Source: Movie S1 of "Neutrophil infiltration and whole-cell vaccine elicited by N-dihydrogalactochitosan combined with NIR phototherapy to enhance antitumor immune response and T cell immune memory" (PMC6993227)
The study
The authors treat subcutaneous B16 melanoma in mice with laser immunotherapy: an intratumoral injection of the immunostimulant N-dihydrogalactochitosan (GC), then 980-nm laser heating (photothermal therapy, PTT) 2 h later. They study the immune responses, including after later rechallenge with tumor cells.

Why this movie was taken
To film endogenous tumor-infiltrating lymphocytes at a rechallenge site in living, anaesthetised CXCR6-GFP mice. Drawn slides introduce the protocol: CFP-B16 cells implanted on day -11, treatment on day 0, a skin-fold window chamber and new CFP-B16 cells about day 40, imaging on day 51. Groups compared in the paper are GC + PTT, PBS + PTT and control; the closing frame is labelled GC + PTT. Green: GFP+ cells, labelled endogenous T cells. Blue: CFP-B16 tumor cells. Confocal time-lapse of a 30 µm z-stack. Red circles are added by the authors. Scale bar 50 µm. The printed clock ends at 0:15:00, probably 15 min; the frame interval is not stated.

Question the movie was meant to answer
How do T cells move in the rechallenged tumor area and around tumor cells, and does this differ between treatment groups?

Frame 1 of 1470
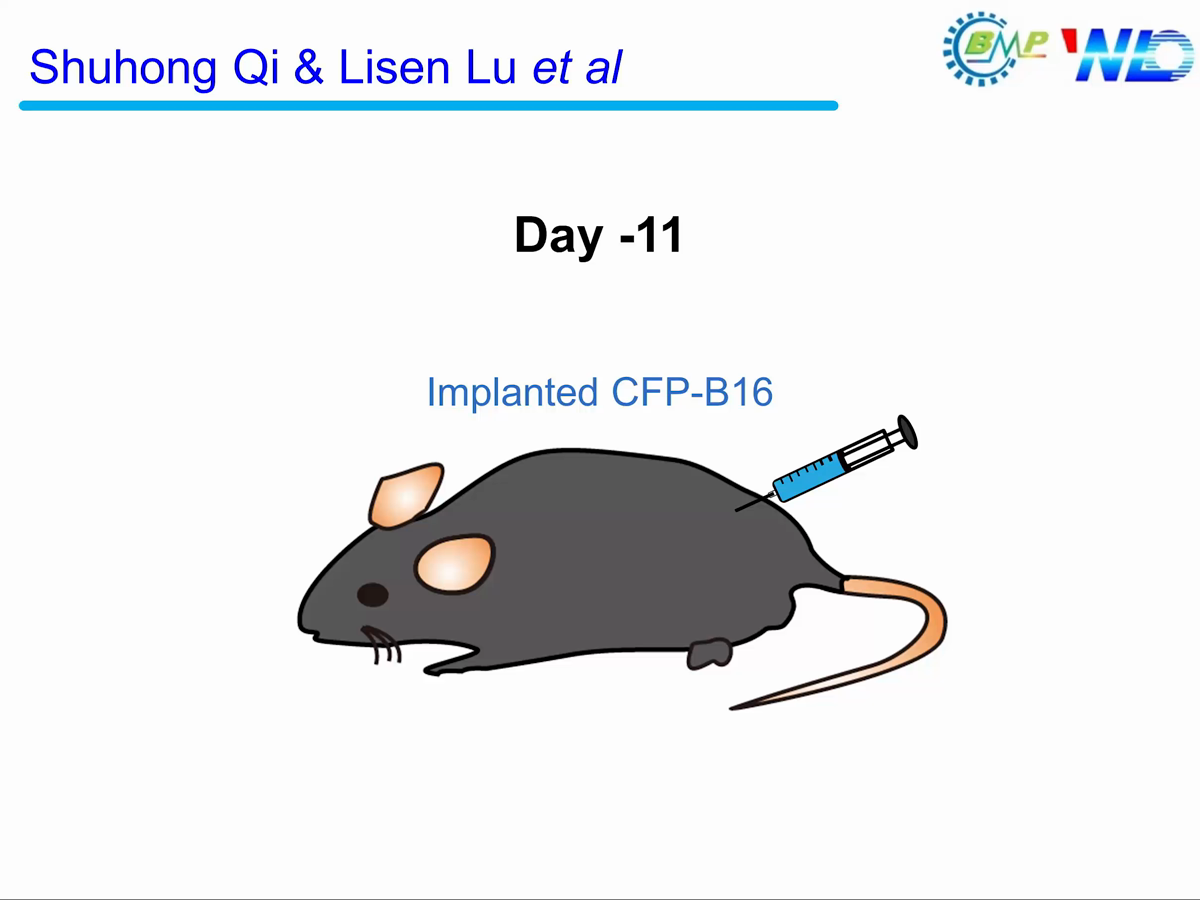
The system is a mouse immune system meeting the same melanoma twice. B16 cells are poorly immunogenic; in other work they display little MHC class I and readily escape T cells. Here they carry CFP, so tumor cells can be told apart from host cells. In CXCR6-GFP mice, the reporter marks cells with an active Cxcr6 locus: from other studies, mainly activated, effector and tissue-resident memory T cells, but also NKT cells and some NK and other innate lymphoid cells, so GFP alone does not prove T cell identity.

The treatment is meant to turn the first tumor into a source of vaccination. Heating should kill melanoma cells and release antigens and danger signals, while GC should stimulate antigen-presenting cells, which then prime T cells in draining lymph nodes. If memory forms, T cells should enter the rechallenge site and crawl through it, slowing or stopping where they recognise antigen. Their speed, paths and contacts with tumor cells are what the movie will probe.

At this point the system is shown only as a drawing: day -11, with CFP-B16 cells being injected toward the rear of the back. The mouse is at its first tumor exposure, before treatment, and no living cell or immune response is visible yet.

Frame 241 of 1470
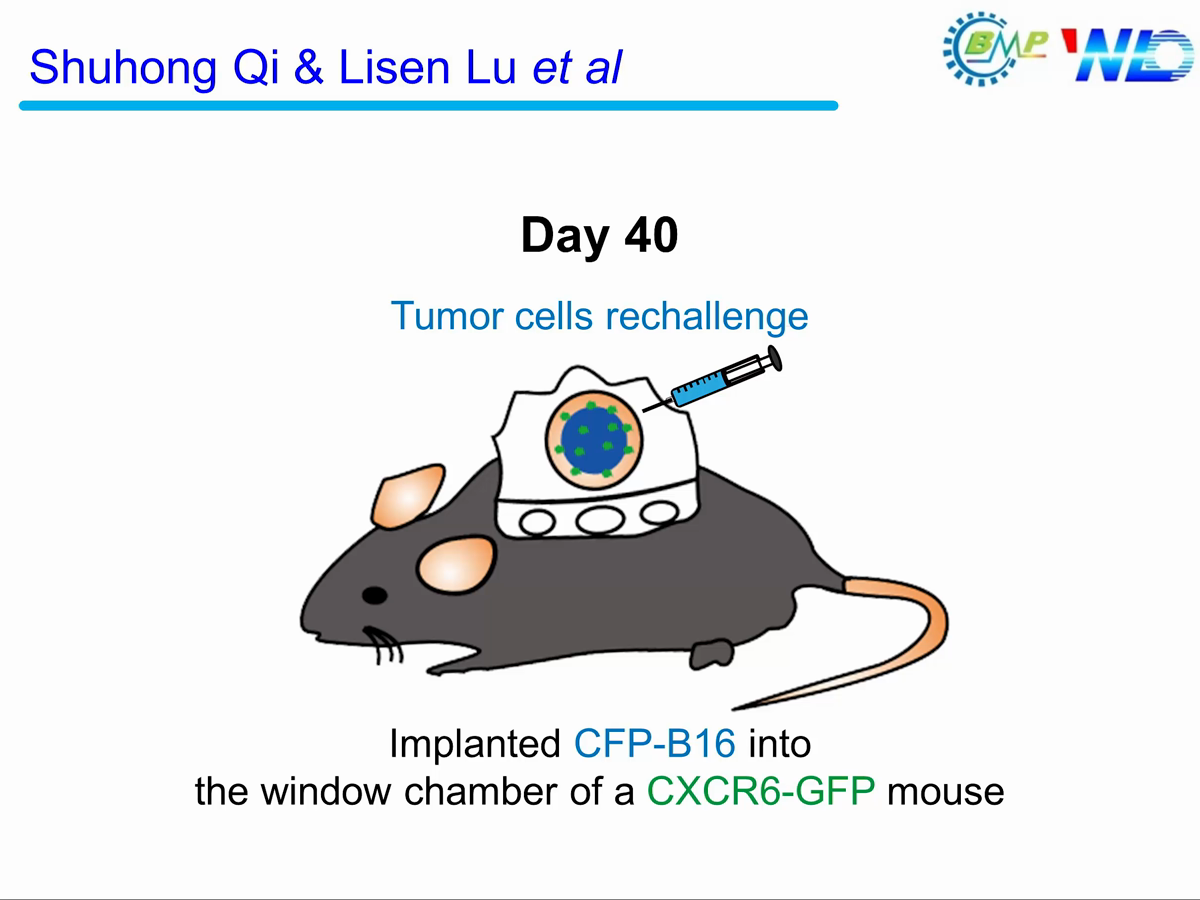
The mouse passes, still only in drawings, from its first tumor through treatment to a second encounter with the same melanoma. On day 0 GC and the 980-nm laser are both aimed at the established tumor. Light of this wavelength is absorbed largely by tissue water, so the heat probably injures tumor and stroma alike, with GC already in place to stimulate the antigen-presenting cells that take up the debris.

By day 40 a primary effector response would normally have contracted, so a strong reaction to new CFP-B16 cells would probably draw on memory T cells, recirculating or resident in skin. The GFP+ cells drawn in and around the tumor are the expected outcome, not observed infiltration. Chamber surgery also inflames skin and could recruit CXCR6+ cells without tumor recognition, so the PBS + PTT and control groups matter. Imaging on day 51 would leave 11 days for recall, but also for new priming.

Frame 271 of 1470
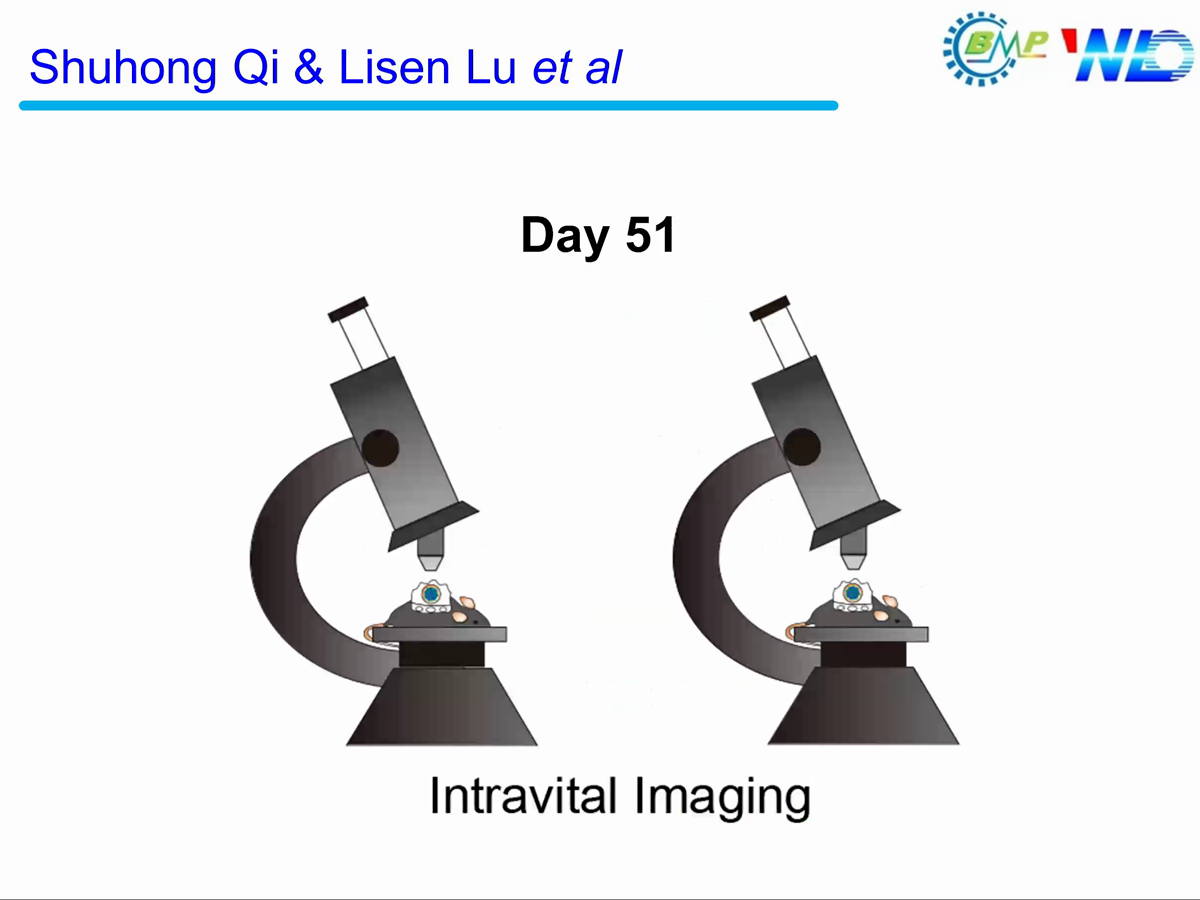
The story reaches day 51, when two rechallenged mice are drawn, each beneath its own objective with its window chamber intact; no living cell is visible yet, so whether GFP+ cells have infiltrated remains open. Imaging inside the anaesthetised animal matters because T cells crawl by actin-driven protrusion and myosin contraction, which depend on warmth, oxygen and the chemokines and matrix around them. A perfused tumor preserves those, though anaesthesia or cooling of the exposed skin could slow the cells.

In other tissues, activated T cells often crawl at roughly 5–10 µm per minute, so about 15 minutes should be enough to separate wandering from arrest. Arrest next to a CFP-B16 cell could reflect antigen recognition, but also confinement by dense matrix or contact with an unlabelled antigen-presenting cell. Killing by T cells in vivo often takes longer, over an hour per B16 cell in liver and spleen (PMC7681101), so such a recording would mainly report search and contact.

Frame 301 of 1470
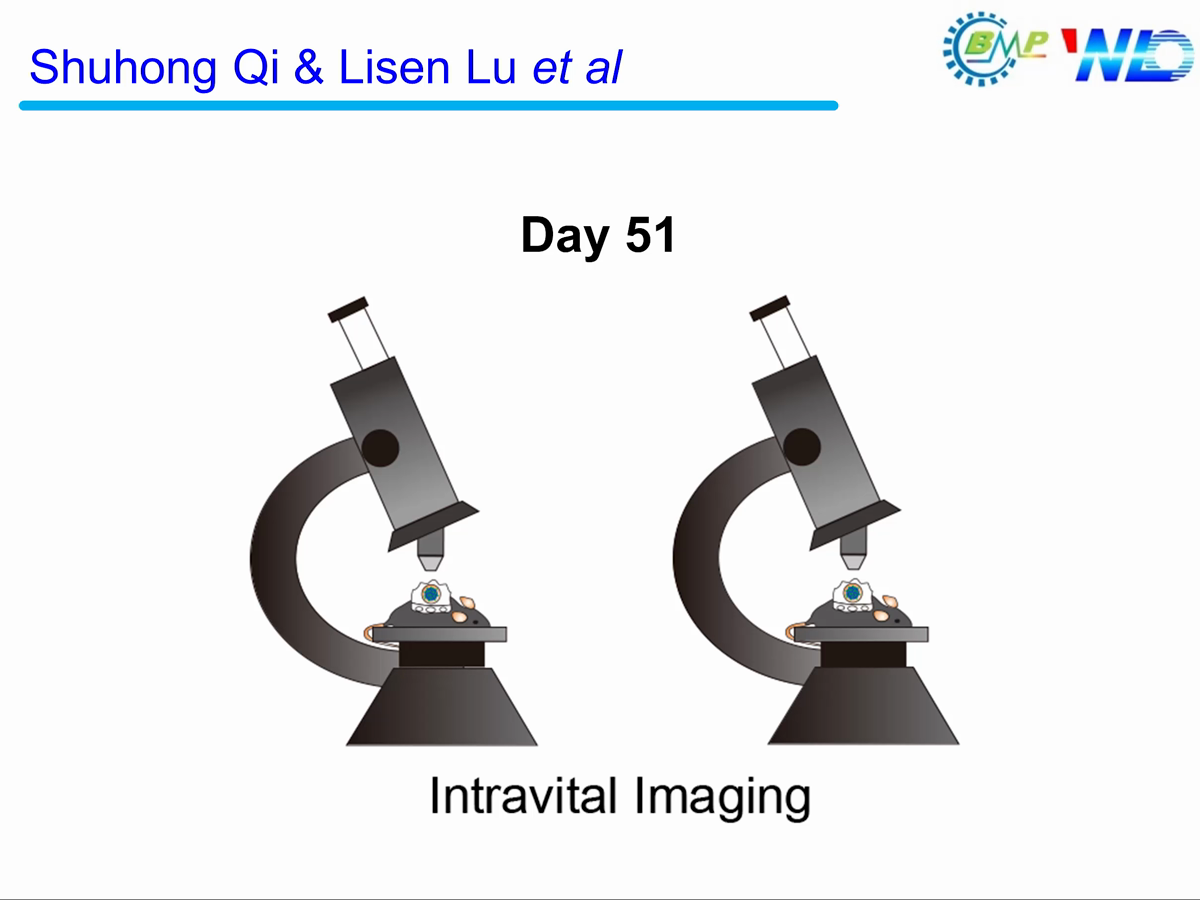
The biology does not advance here: the drawing of day 51 is unchanged, so the movie still gives no evidence about GFP+ cells or their contact with CFP-B16 cells. The two mice drawn, each with its own window chamber under an objective, probably stand for different treatment groups, although neither is labelled.

That pairing matters because both animals would share the surgery, the anaesthesia and the new tumor cells, so a consistent difference in T cell movement across several mice would point to the earlier treatment rather than to inflamed skin. Even then, faster or slower crawling could come from a tumor of different size, density or blood supply as well as from T cell memory.

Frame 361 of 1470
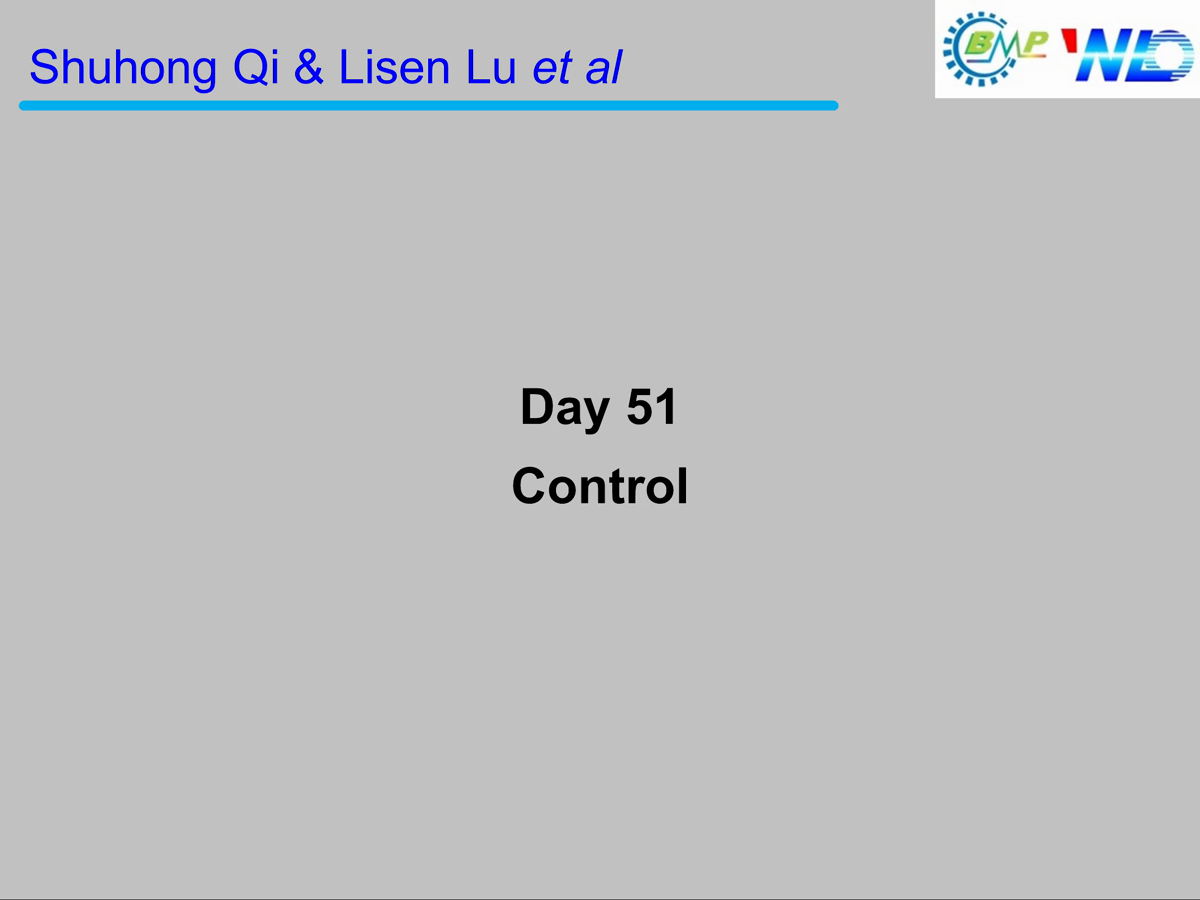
The control mouse comes first, named only by a title for day 51, so no T cell or tumor cell has been seen yet. Untreated B16 usually kills mice within a few weeks in other work, so this animal probably did not carry a first tumor from day -11; it may be a tumor-naive mouse given CFP-B16 cells around day 40.

If so, its T cells would be meeting melanoma for the first time. Eleven days is enough for naive T cells to be primed in the lymph node, expand and enter the tumor, so GFP+ cells could appear here without any memory. They could also be skin-resident or drawn in by the surgery.

This qualifies my last note: a difference from treated mice could then reflect earlier tumor exposure as well as treatment, and PBS + PTT would be the closer comparison for the effect of GC.

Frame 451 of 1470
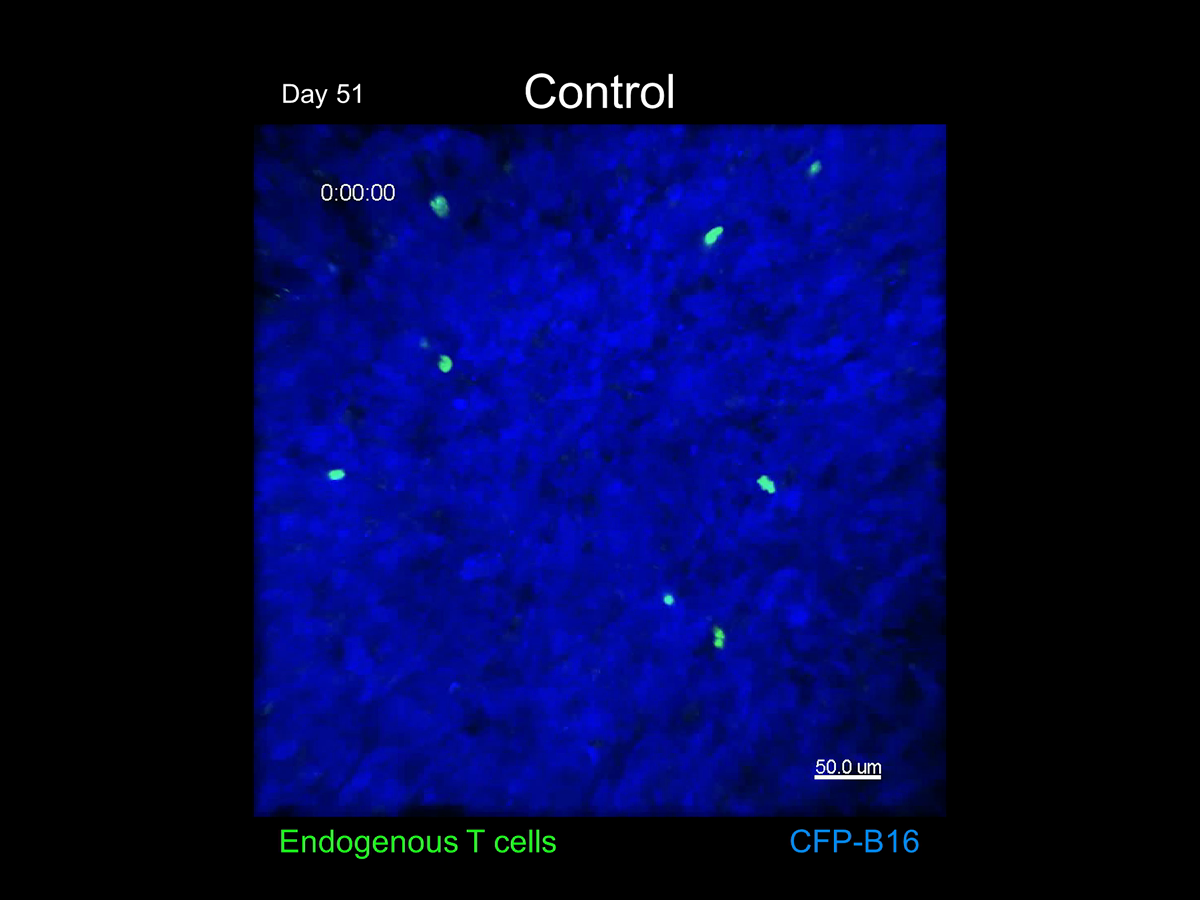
In the control mouse, CFP-B16 cells have built a nearly continuous tumor that few lymphocytes have entered. CFP fills a field roughly 0.5 mm across, and only about eight GFP+ cells are scattered through it. So some infiltration happens without the treatment, but by day 51 it has not visibly cleared the tumor here. The sparseness fits a poorly immunogenic tumor that primes few T cells, and probably vessels and chemokines that recruit few of them, though one field may not represent the whole tumor.

The GFP+ cells sit singly, without the clusters that local proliferation or shared recognition of a target might produce. Most are compact, about 10 µm across; a few are elongated or lobed, as crawling lymphocytes can be. Rounded cells may be paused, but the clock reads 0:00:00, so shape alone cannot establish movement. In tumor this dense, nearly every GFP+ cell lies beside CFP-B16 cells, so proximity is weak evidence of recognition.

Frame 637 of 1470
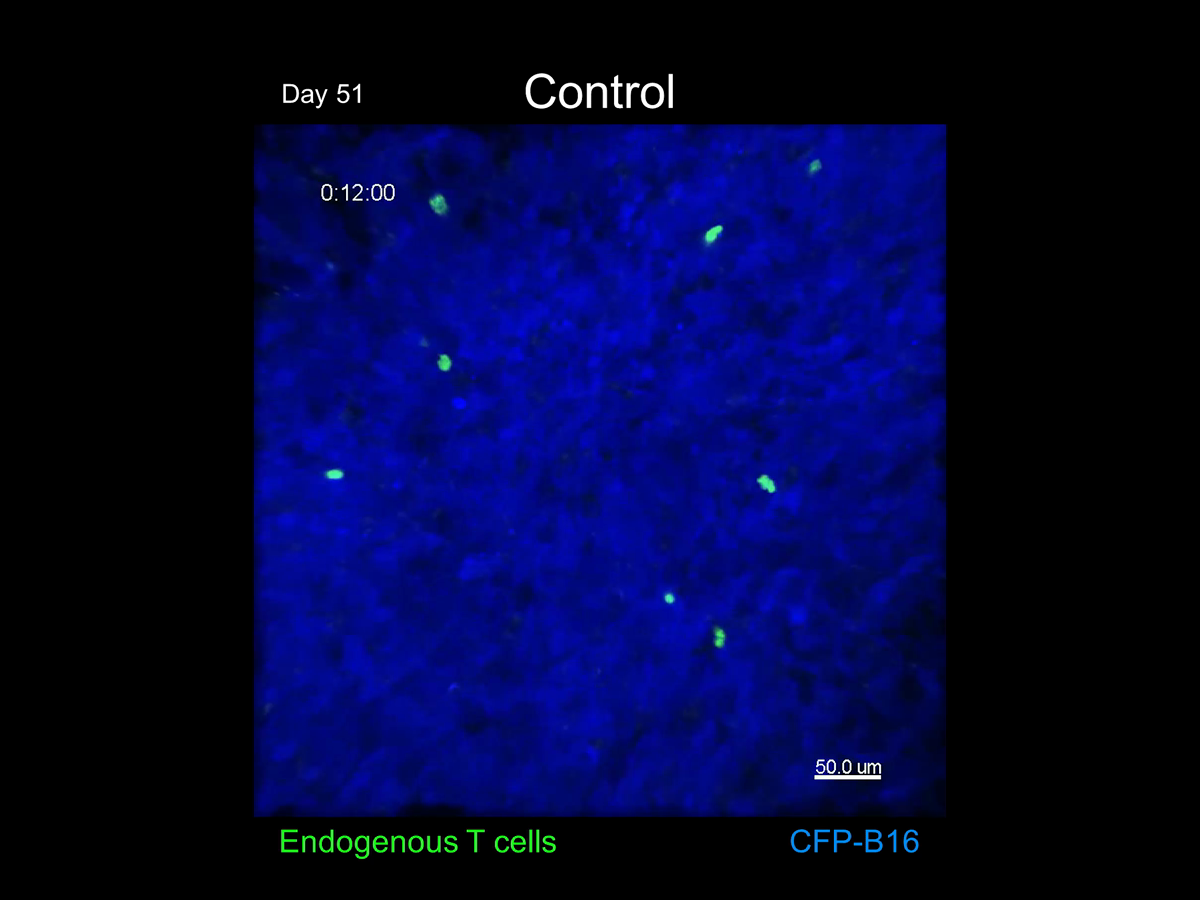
The GFP+ cells in the control tumor are not searching it: over 12 minutes each stays beside the same CFP-B16 cells, shifting by no more than about 2 µm, close to tissue drift. Crawling at usual rates would have covered 60 µm or more of path. None enters or leaves the imaged volume, and no tumor cell is visibly lost.

Their outlines barely change either, so the elongated and lobed shapes I linked to crawling are not signs of migration here. T cells stopped on a target often keep probing with small protrusions in other studies, so such uniform stillness argues weakly against antigen-driven arrest. More probably, tightly packed tumor confines them, or poor oxygen supply, few chemokine cues or dysfunction quiets their actomyosin; some could be dying. Cooling or anaesthesia could also stop them all, which brisk movement in a treated mouse imaged the same way would make less likely.

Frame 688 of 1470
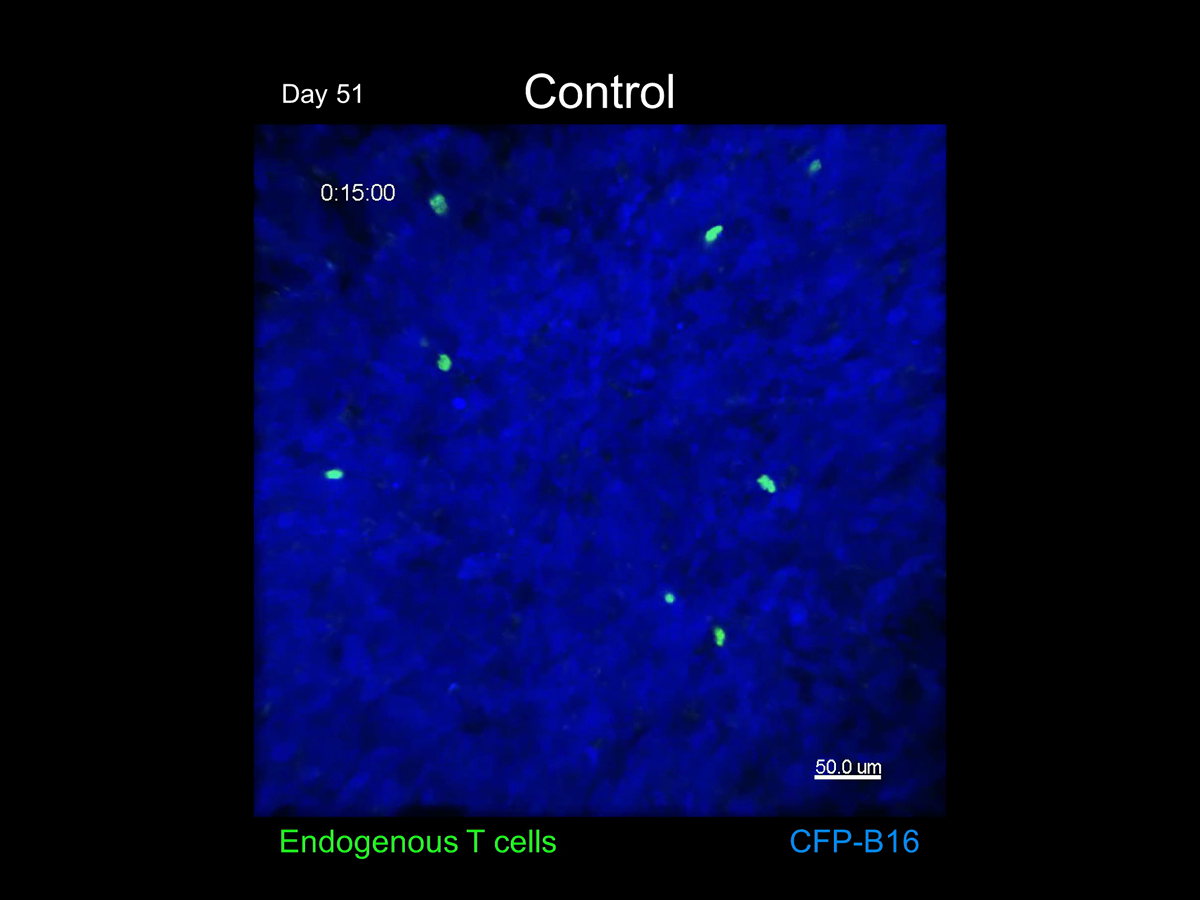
The control T cells keep still to the end of the recording: from 12 to 15 minutes all eight GFP+ cells hold their places among the CFP-B16 cells, with no net step and no lasting change of outline.

In other tissues, crawling T cells alternate runs with pauses that usually last only a few minutes. At the half-minute steps of the clock, a run at ordinary speed would show as a shift of several micrometres. All eight cells staying put for 15 minutes therefore points to a lasting state shared across this tumor, not to chance pauses. It does not separate confinement, dysfunction or a cooled preparation.

The smallest GFP+ body, about 6 µm across and round, could be a dying cell or a fragment, or a cell only partly inside the imaged depth; its steady signal does not decide. The tumor also persists unchanged, but 15 minutes is too short to judge killing or growth.

